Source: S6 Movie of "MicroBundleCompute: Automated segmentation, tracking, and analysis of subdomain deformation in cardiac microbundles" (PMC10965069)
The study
The authors present open-source software that tracks natural image texture in movies of beating engineered heart tissue (human iPSC-derived cardiomyocytes) by optical flow, and test it on synthetic movies and three experimental platforms.

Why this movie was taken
It is a software output for Example 3 of "Type 2" (FibroTUG): cardiomyocytes on a soft, aligned electrospun fibre matrix suspended between two PDMS pillars, contracting spontaneously at 37°C. Single panel: the greyscale transmitted-light movie (almost certainly brightfield; one of the 24 dataset movies is phase contrast, not identified in the text) with tracked marker points overlaid inside the tissue mask. Point colour is absolute displacement in pixels (purple 0 to yellow about 14), measured from the first frame of each segmented beat; it is not fluorescence. Labels give frame and beat number (frames 63 to 328, beats 0 to 4). Type 2 movies were acquired at about 65 Hz; no clock or scale bar. Displacement values in the text imply about 0.9 µm per original pixel; the display is resized.

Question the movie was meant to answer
How is displacement distributed across the tissue, and how does it change over time during beating?

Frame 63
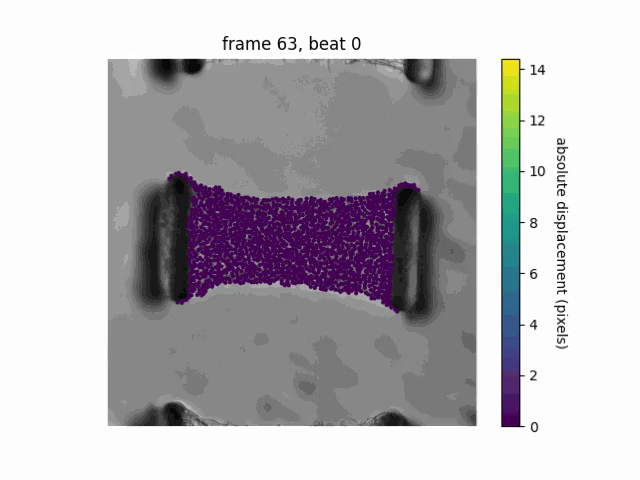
The tissue is a sheet of human iPSC-derived cardiomyocytes on a soft mat of aligned fibres, slung between two flexible PDMS pillars that act as its tendons. In cardiomyocytes generally, an action potential passes from cell to cell through gap junctions, calcium enters and is released from the sarcoplasmic reticulum, and calcium binding to troponin lets myosin pull on actin. Sarcomeres shorten, and adhesions pass the force to neighbouring cells, fibres and pillars; calcium removal then lets the bent pillars and stretched matrix restore length. These cells pace themselves, as immature iPSC-derived cardiomyocytes commonly do. The movie asks where the tissue moves during each beat, and whether that pattern repeats.

The tissue is now at the reference point of beat 0, probably in diastole. Every marker reads zero, but this is by definition, so it cannot by itself prove full relaxation. The free edges curve inward, leaving mid-tissue about two-thirds as wide as the attachments, which suggests standing tension from the cells and stretched mat, though mat shape may contribute. Because displacement measures travel rather than shortening, a region could later move far simply because its neighbours pull it.

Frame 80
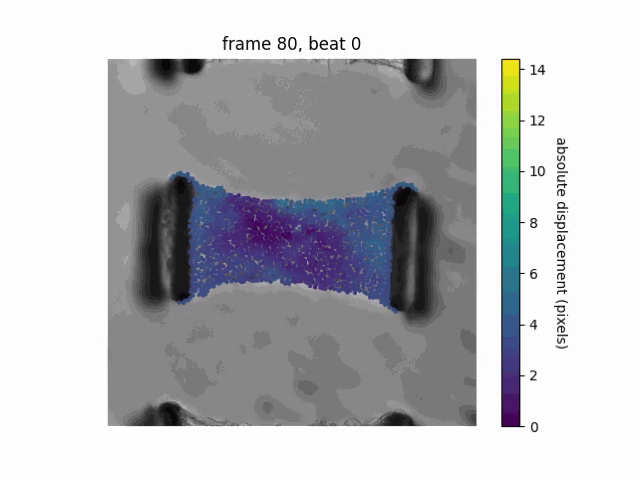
The cardiomyocytes have fired and are now in early contraction, after a quiet spell of about 0.2 s in which no marker moved appreciably until frame 77. That flat baseline strengthens the earlier reading that the beat's reference point is diastole. Within the next three frames (about 45 ms), tissue at both pillars travels about 3 µm (one unit of the movie's scale is about 0.9 µm), and the pillars tip slightly inward. Such near-synchronous onset fits rapid gap-junction spread of excitation and a steep calcium rise, although tension also passes passively along the fibres, so motion cannot locate the pacemaker.

An oblique band through the middle barely moves. Its cells are probably not silent: opposing pulls toward the centre would cancel there while displacement accumulates toward the ends. Sideways motion leads. The mid-upper edge moves about 4 µm, mostly inward, and the opposite edge about 2.5 µm, so mid-tissue has narrowed by 3–4% while its length has shortened only about 2%. Strain mapped from the same recording is uneven under the upper edge: one mid-tissue segment is stretched about 2% lengthwise while its neighbour shortens about 4%, suggesting earlier or stronger contraction next to a later or weaker segment.

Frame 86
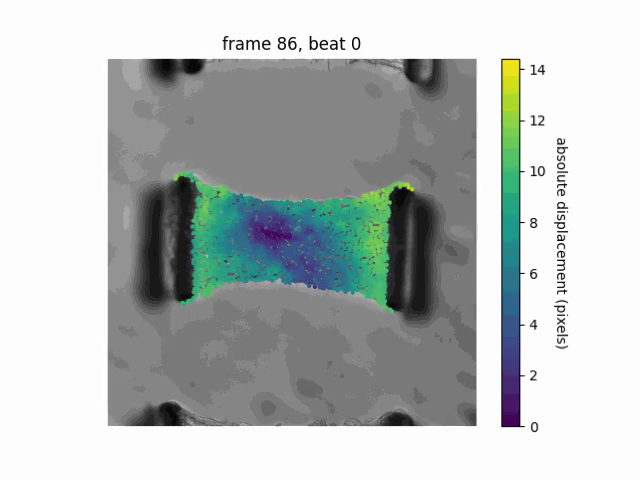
The cardiomyocytes are still shortening, and systole has not visibly ended: over about 90 ms, tissue at the pillars goes from roughly 3 to 9–10 µm of travel, rising in every frame without a plateau. Both pillars bend further inward by similar amounts, as expected if similarly stiff pillars share one line of tension. Together they have let the tissue shorten by about 5% since rest, so the cells are doing work on the pillars as well as building force. Underneath, calcium-activated myosin is probably still cycling.

The oblique quiet band shrinks to an island nearer one pillar, and the island drifts about 20 µm toward mid-tissue, as expected if the balance of opposing pulls shifts while force builds. Strain mapped from the same recording shows its cells shortening by about 4%, so they are not silent. The shorter side moves its pillar nearly as far, so it shortens more per unit length.

The mid-upper edge, which led earlier, gains about 3 µm while the ends gain about 6 and overtake it. Most of its inward shift was already made, so it cinches readily at low load and then meets resistance.

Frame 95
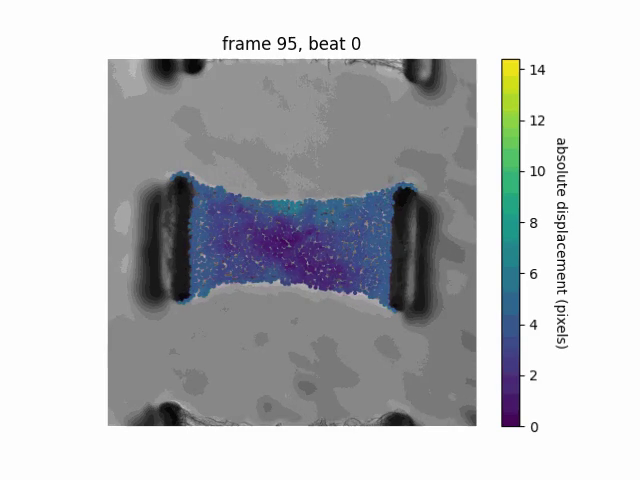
The cardiomyocytes pass peak systole and are now well into relaxation. Tissue at the pillars reaches about 10–11 µm of travel around frames 89–91, a total shortening of about 6%, with no long plateau. It then falls to about 3 µm within some 60 ms as both pillars swing outward. The return is faster than the rise, which took about 0.2 s. Underneath, SERCA and sodium–calcium exchange are probably clearing calcium so that cross-bridges detach, while the bent pillars and strained fibres supply the recoil that re-lengthens the sarcomeres.

The mid-upper edge, first to move, is the last to recover. It keeps drawing inward until frame 93, about 45 ms after the lengthwise peak, and still sits at about 4.5–5 µm when both ends have dropped below it. Strain mapped from the same recording shows a segment just inside this edge still about 7% shortened when most of the tissue is near 2%. Locally prolonged contraction therefore probably contributes, though weak sideways recoil at an unanchored edge could add to it.

The still island moves further toward mid-tissue and widens again into an oblique band, as expected if it marks a shifting balance of pulls.

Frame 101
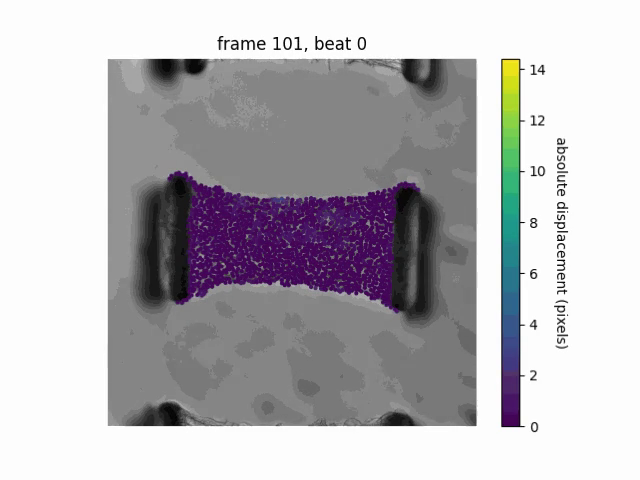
The cardiomyocytes complete relaxation and the tissue settles back into diastole. Tissue at both pillars falls from about 3 µm to under 1 within roughly 60 ms, then barely moves. The return slows in its final frames, as expected when the recoil of the pillars and fibres fades near rest length and the last cross-bridges detach; calcium has probably dropped close to its diastolic level. Recovery from peak takes about 0.15 s overall, somewhat less than the 0.2 s rise.

Both ends return to nearly the position they started from, so the beat is largely elastic, with no obvious lasting stretch or slippage of the attachments. This strengthens the reading that the reference point was diastole. The oblique band vanishes with the opposing pulls that created it.

The mid-upper edge lags until the last few frames. A spot on it and a patch inside the tissue near one pillar then still read about 1–2 µm, but the tissue texture itself is back to within about 0.5 µm at the edge and less in the patch. Most of that remainder is therefore tracking error, not persistent contraction.

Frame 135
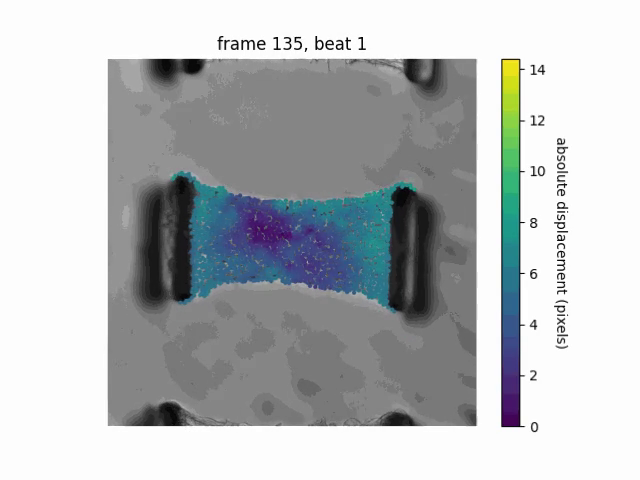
The cardiomyocytes rest in diastole for about 0.4 s, then fire again and are now in mid-contraction of a second beat. No marker moves appreciably through frame 129; within the next 90 ms both pillars are pulled inward and tissue beside them travels about 5 µm. Matched to the same phase of the first beat, the interval is about 0.82 s, or about 73 beats per minute. During the rest, the cells probably keep calcium low and refill the sarcoplasmic reticulum while pacemaking currents bring some of them back to threshold. Meanwhile the pillars of both neighbouring tissues, partly in view, are drawn inward and released, so those tissues beat while this one rests and are not driven by the same pacemaker signal.

The quiet oblique band returns, stillest nearer the same pillar, so the balance of pulls probably reflects fixed cell arrangement, fibres and stiffness rather than chance activation. The mid-upper edge again moves as much as the ends.

The patchy remainder of the first beat stayed unchanged until the reference was reset, although the tissue texture there is at rest, which favours tracking error over slowly relaxing cells.

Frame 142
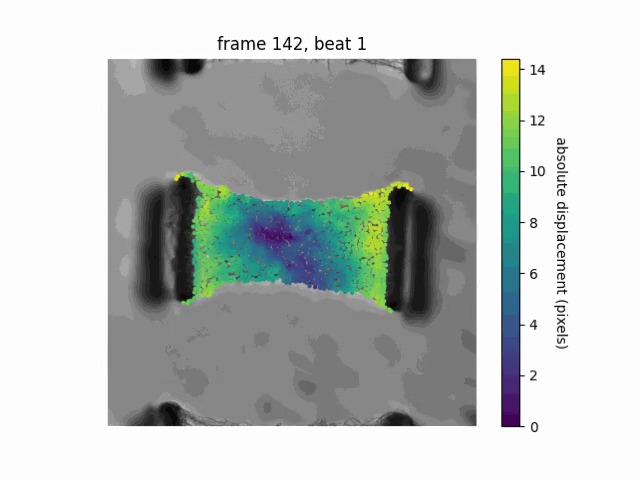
The cardiomyocytes carry the second contraction to near peak systole: over about 110 ms, tissue beside the pillars goes from roughly 5 to 10–11 µm of travel, and both pillars bend further inward. The ends gain about 1 µm per frame at first, then well under half that. Slowing fits a rising load, as each increment of pillar bending opposes myosin more strongly, probably while calcium activation starts to fade. Relaxation has not begun. Total shortening is about 6%, close to the first beat, so calcium release and the contractile response probably recovered well during diastole.

The still island shrinks and drifts toward mid-tissue as force builds, as in the first beat, so the shift in balance is itself reproducible. The mid-upper edge gains only about 2 µm and the ends overtake it, as before.

One pillar moves slightly farther than the other, and tissue at its upper corner moves most, near 12 µm. Uneven pull across the tissue's width may twist or tilt that pillar, though sideways motion could also contribute.

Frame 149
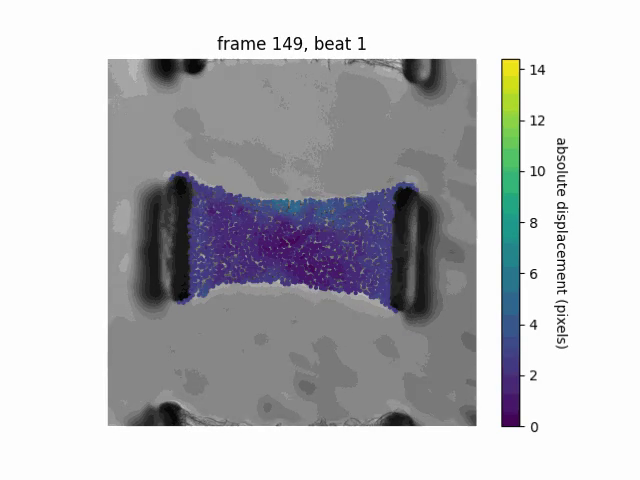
The cardiomyocytes reach peak systole and then relax abruptly. Tissue beside the pillars stays near 10–11 µm of travel through frame 144, with only a slight decline by 145, then falls to about 5, 3.5 and 2 µm at frames 147–149 as both pillars swing outward. At its fastest that is over 2 µm per frame, about twice the speed of the rise. In isolated myofibrils, force first declines slowly while sarcomeres stay isometric, then falls fast once a few sarcomeres suddenly give (PMC7932984). Something similar may be happening here: calcium falls, and recoil from pillars and fibres then stretches sarcomeres whose cross-bridges are detaching.

The beat peaks about 0.8 s after the first and falls on nearly the same schedule, so pacing and calcium clearance are probably steady.

The mid-upper edge again recovers last, at about 4 µm, most of it inward. A segment just inside it again stays shortened after the rest has let go, so this repeated lag suggests a fixed local property, with prolonged local contraction probably part of it. The extra travel at one pillar's upper corner disappears with the load, as expected of elastic twist or tilt.

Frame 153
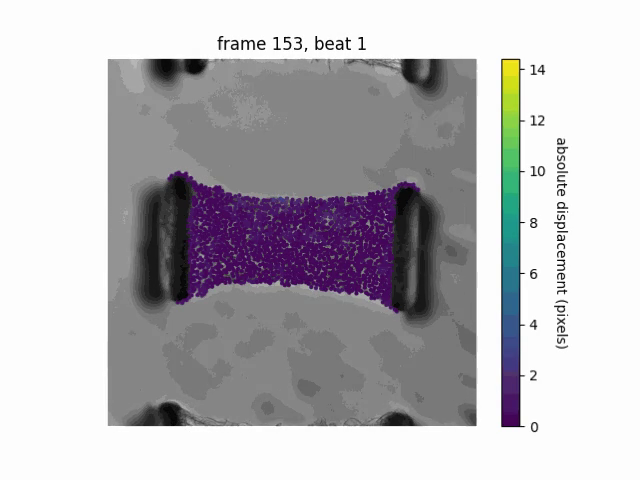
The cardiomyocytes finish their second relaxation and the tissue is back in diastole. Over about 60 ms, tissue beside both pillars falls from roughly 2 µm to under 0.5, losing less with each frame. This tapering fits elastic recoil that weakens as pillars and fibres near rest length, with viscous drag and the last detaching cross-bridges probably slowing the end. SERCA and sodium–calcium exchange have presumably brought calcium close to its resting level.

Recovery from peak takes about 0.15 s, as in the first beat, and both ends again return almost to their start, so repeated loading leaves no obvious lasting stretch or slippage.

The mid-upper edge and the patch near one pillar again read about 1 µm. Recurrence at the same sites fits local tracking error where texture follows poorly, as it did after the first beat. That error is too small to explain the edge's lag, which reached about 2 µm a few frames ago and is plain in the movement of the edge itself.

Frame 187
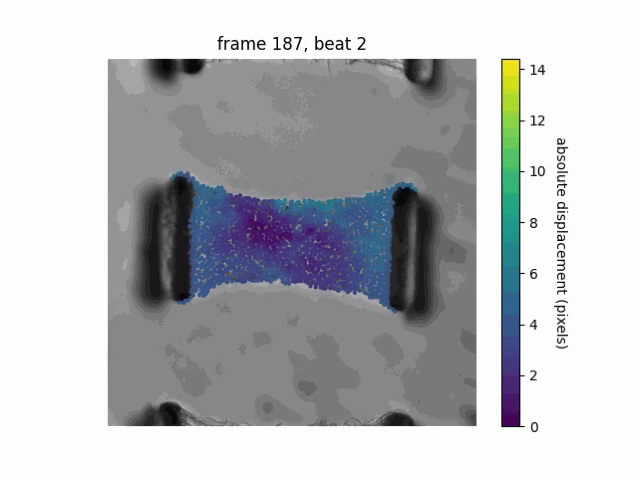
The cardiomyocytes rest in diastole, then fire a third time and are now in early to mid contraction. The pillars hold still through frame 183, about 0.45 s of quiet; within the next 60 ms, tissue beside both is pulled inward by roughly 3.5–4 µm. Phase matching again gives about 0.82 s per beat, so the pacemaker is steady. During the pause, pacemaking currents are probably bringing some cells back to threshold while sodium and calcium channels recover for the next action potential.

The mid-upper edge is ahead of the ends again, at about 4.5 µm, and most of that is inward. Because every marker was reset to zero during the rest, this lead is not the earlier residual carried over, which strengthens the case for early inward cinching: mid-tissue has already narrowed by about 4% against 2% of shortening. The oblique quiet band also returns in place, again fitting a fixed balance of pulls.

The patch near one pillar kept its reading until that reset while the texture there was at rest, favouring tracking error over slow relaxation.

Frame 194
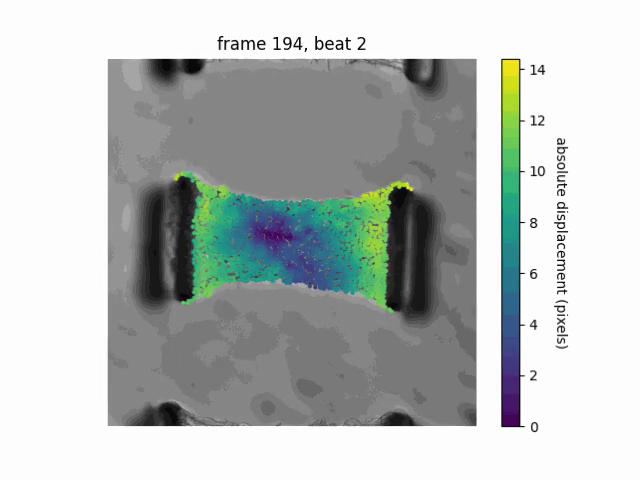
The cardiomyocytes drive the third contraction close to peak systole, still shortening. Over about 110 ms, tissue beside the pillars goes from roughly 4 to 9–10 µm of travel as both pillars bend inward. The ends gain about 1 µm per frame at first and about half that by the last frames, again as expected when myosin works against a rising pillar load. Nearly matching the second beat's travel at this stage suggests that calcium release and myofilament response are stable from beat to beat.

The mid-upper edge gains about 3 µm, half as much as the ends, which overtake it within about 45 ms. Its early movement is mainly inward cinching that soon meets resistance, probably from the fibre mat and from cells already shortened, whereas shortening along the fibres keeps adding up toward the pillars.

The still island again drifts toward mid-tissue as force builds. The upper corner clearly outruns the lower one at the pillar that moves farther, reaching about 11–12 µm; at the other pillar the difference is slight. The upper side of the tissue may pull harder near the first pillar, or that pillar may twist.

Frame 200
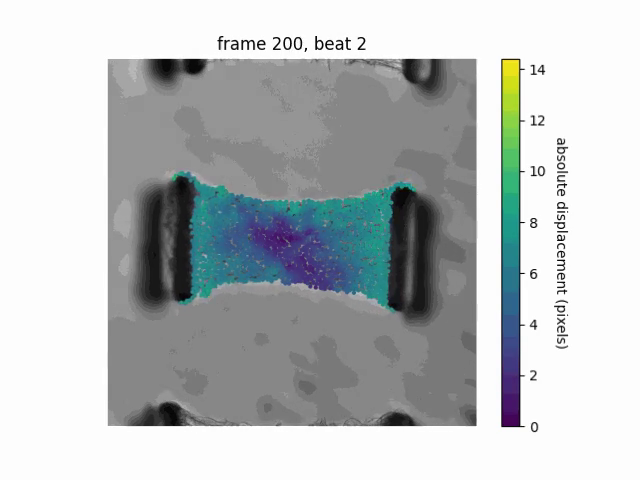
The cardiomyocytes hold peak systole briefly, then relax abruptly. Tissue beside the pillars stays near 10–11 µm of travel for about three frames (roughly 45 ms) and slips slightly. It then drops to about 8–9 and 6 µm in successive frames as both pillars swing outward. At the plateau, active force and pillar recoil nearly balance; the sudden release again suggests that cross-bridges are detaching as calcium falls, letting stored elastic energy re-lengthen weakening sarcomeres.

Both the peak and this collapse come about 53 frames after those of the second beat, as they did from first to second, so excitation, calcium clearance and mechanical recoil are probably all keeping time.

The mid-upper edge loses only about 1.5 µm while the ends lose about 4, and it actually shifts slightly further inward as the ends let go. Tracking error cannot explain that, so slower local recovery gains support. The upper corner's extra travel mostly fades with load, consistent with elastic, uneven pull.

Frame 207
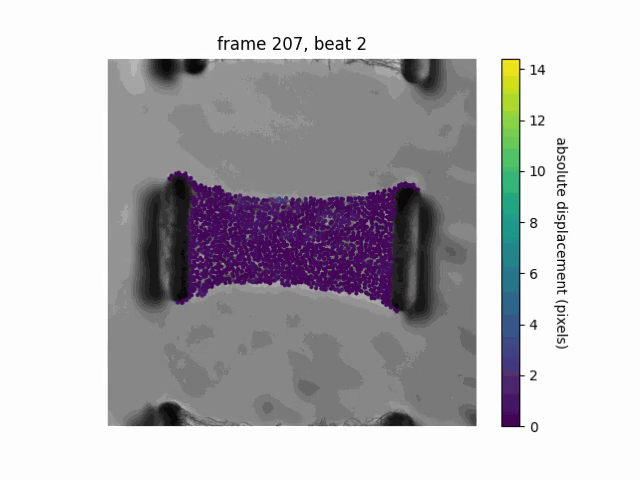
The cardiomyocytes complete their third relaxation and the tissue returns to diastole. Tissue beside the pillars falls from about 6 µm to under 1 within roughly 75 ms, losing about 2 µm in the first frame and progressively less after that, then holds still. Such tapering again fits pillar and fibre recoil running down as the last cross-bridges detach. Calcium has probably been returned to the sarcoplasmic reticulum or extruded. The ends recover almost fully for a third time, so the beats remain largely elastic.

The mid-upper edge falls from about 6 to just over 1 µm, staying behind the ends until about frame 204, after which a small spot on it keeps a reading of about 1 µm that is mostly tracking error. The lag is therefore not confined to the first moments of relaxation. The opposite free edge recovers nearly in step with its own earlier movement, so weak recoil of unanchored edges in general explains the lag less well than something local to the upper edge, such as cells that relax later.

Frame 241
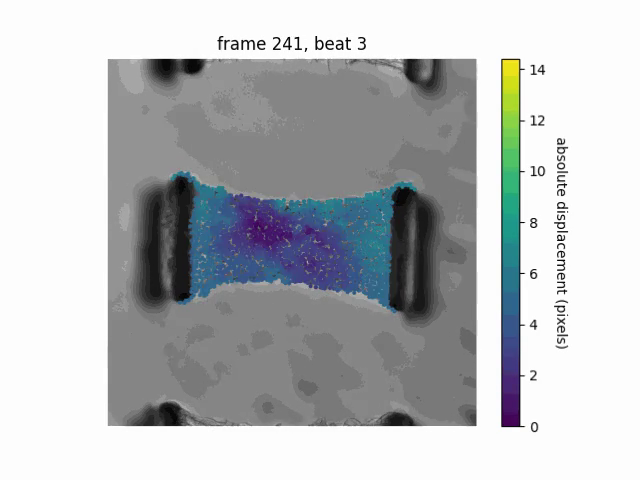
The cardiomyocytes rest in diastole for another 0.4 s or so, then fire a fourth time and are now in mid-contraction. Both pillars stay still through frame 235 or so; within the next 90 ms they bend inward and tissue beside them travels roughly 4–5 µm. This closely matches the second beat at frame 135, two cycles of about 53 frames earlier, so pacemaking and the coupling of excitation to force probably remain steady.

The still island and oblique band return in place, again pointing to fixed structure. The mid-upper edge moves about 5 µm, and the opposite free edge also moves more than the tissue inside it. Both edges shift inward, by about 4 and 2.5 µm, narrowing mid-tissue by 4–5% while it has shortened by less than 3%. Shortening along the fibres alone would tend to widen or thicken the tissue, so some cells probably pull obliquely or across the fibres, perhaps helped by edge tension, and the tissue probably thickens instead.

The third beat's patchy residual persists until the reset, again favouring tracking error.

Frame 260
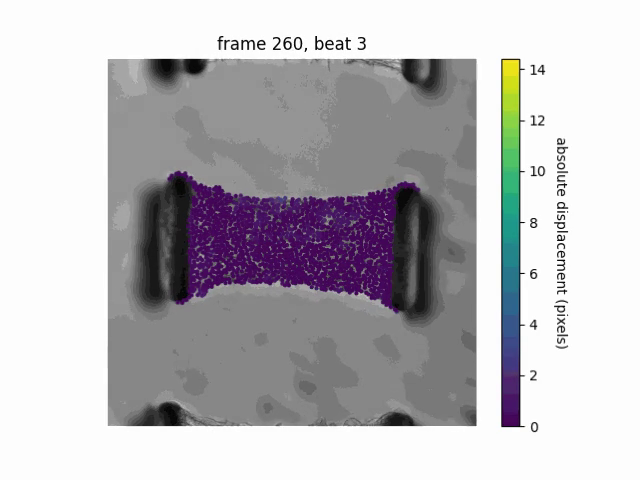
The cardiomyocytes complete their fourth contraction and return to diastole. Tissue beside the pillars reaches about 10 µm of travel by frame 247 and is slightly higher around 249–251, with one upper corner near 12. It then drops to about 4.5, about 1 and under 0.5 µm at frames 254, 257 and 260 as both pillars swing outward. The timing again follows the previous beat by about 53 frames, so pacing, calcium release and clearance probably remain steady, with little sign of fatigue or lasting stretch.

Frames 241 and 254 have the same overall shortening, just under 3%, during rise and fall. The tissue's interior width is then nearly the same, so most of its narrowing follows load. The mid-upper edge, however, sits about 4 µm inward on the rise and 5 µm on the fall. Its early lead thus largely reflects easy movement at low tension, but its lag is real and local.

The still island lies nearer mid-tissue during relaxation, so the path is not perfectly reversible; uneven local relaxation or viscous drag could explain this. As this tissue lets go, the pillars of the neighbour on its upper side are drawn inward, on that tissue's own rhythm.

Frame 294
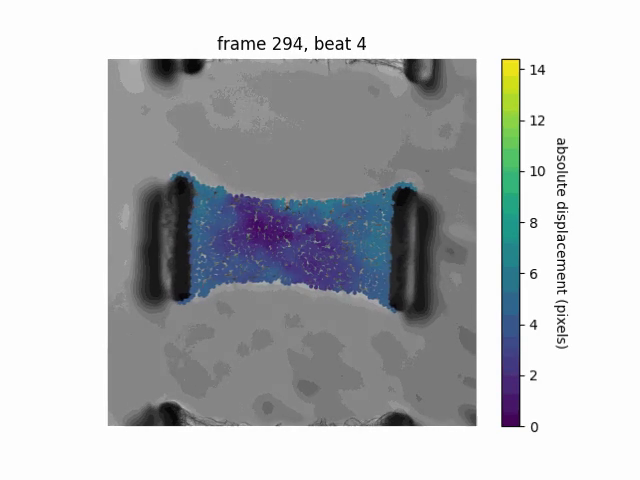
The cardiomyocytes rest in diastole for at least 0.4 s, then fire a fifth time and are now in mid-contraction. Both pillars hold still through frame 290; within the next 60 ms they are pulled inward and tissue beside them travels about 4 µm. This nearly repeats frame 241, one cycle of about 53 frames earlier, so the rhythm remains near 73 beats per minute. Steady pacemaker depolarisation and well-recovered calcium stores probably underlie it.

The still island and oblique band return in place, and both free edges again move more than the tissue just inside them, supporting fixed structure and sideways cinching. The upper corner already outruns the lower one at one pillar, so the uneven pull across the tissue develops during loading, not only at peak.

During rest, the mid-upper edge's reading of about 1 µm shrinks slightly while the inner patch persists until the reset. The tissue texture itself is within about 0.3 µm of rest at both sites, so slow recoil at the edge can be no more than a small part of the residual; tracking error accounts for the rest.

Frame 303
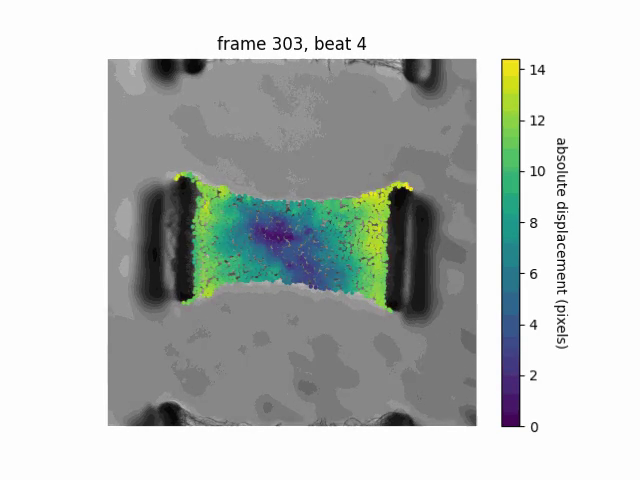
The cardiomyocytes bring the fifth contraction to about peak systole. Over roughly 140 ms, tissue beside the pillars goes from about 4 to 10–11 µm of travel as both pillars bend inward. The ends gain about 1 µm per frame at first but only 0.1–0.2 by the end, when pillar and matrix recoil probably nearly balance active force. Peak travel, and a total shortening of about 6%, match the first beat four cycles earlier, so neither calcium release nor myosin's response shows obvious fatigue.

The mid-upper edge gains about 3 µm, half as much as the ends, which overtake it again, supporting the reading that it moves readily at low load and then meets resistance. One upper corner leads again, near 12 µm at the pillar that moves farther.

The still island contracts and drifts about 20 µm toward mid-tissue, as in earlier beats: the balance of pulls shifts as force builds, perhaps because the two sides strengthen or stiffen unequally. Strain mapped from the same recording shows that the island itself shortens by about 4%, less than the 7–10% of some neighbouring segments.

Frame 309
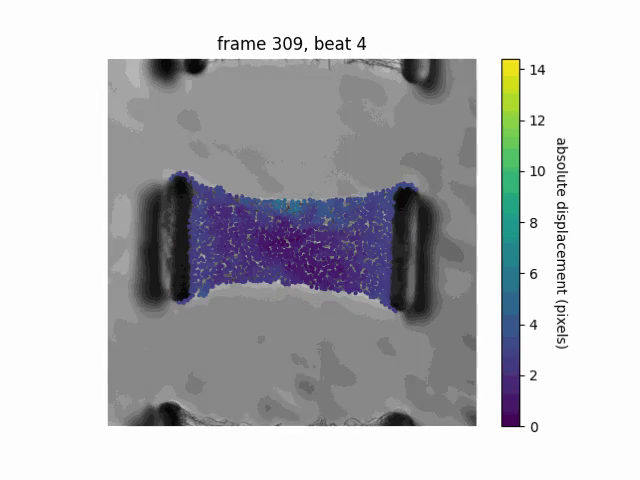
The cardiomyocytes leave peak systole and relax abruptly. Tissue beside the pillars holds near 10–11 µm of travel through frame 304, slips under 1 µm, then drops to roughly 8, 5, 3.5 and 2 over frames 306–309 as both pillars swing outward together. At its fastest, about 2.5 µm per frame, the release is about twice as fast as this beat's rise. As calcium falls, cross-bridges probably detach faster than they re-form, and stored elastic energy in the pillars and fibres re-lengthens the sarcomeres. The timing again follows earlier beats by about 53 frames per cycle, so calcium clearance probably remains steady.

The mid-upper edge still sits near 4 µm. At the same overall shortening it lies roughly 1 µm further inward than it did during this beat's rise, and a segment just inside it again stays shortened after its neighbours have let go. Part of its motion follows load, but the delay is better explained by cells there that contract longer, or by slow local recoil.

The upper corner's excess fades with load, again suggesting elastic, uneven pull, and the still island broadens toward mid-tissue as opposing pulls subside.

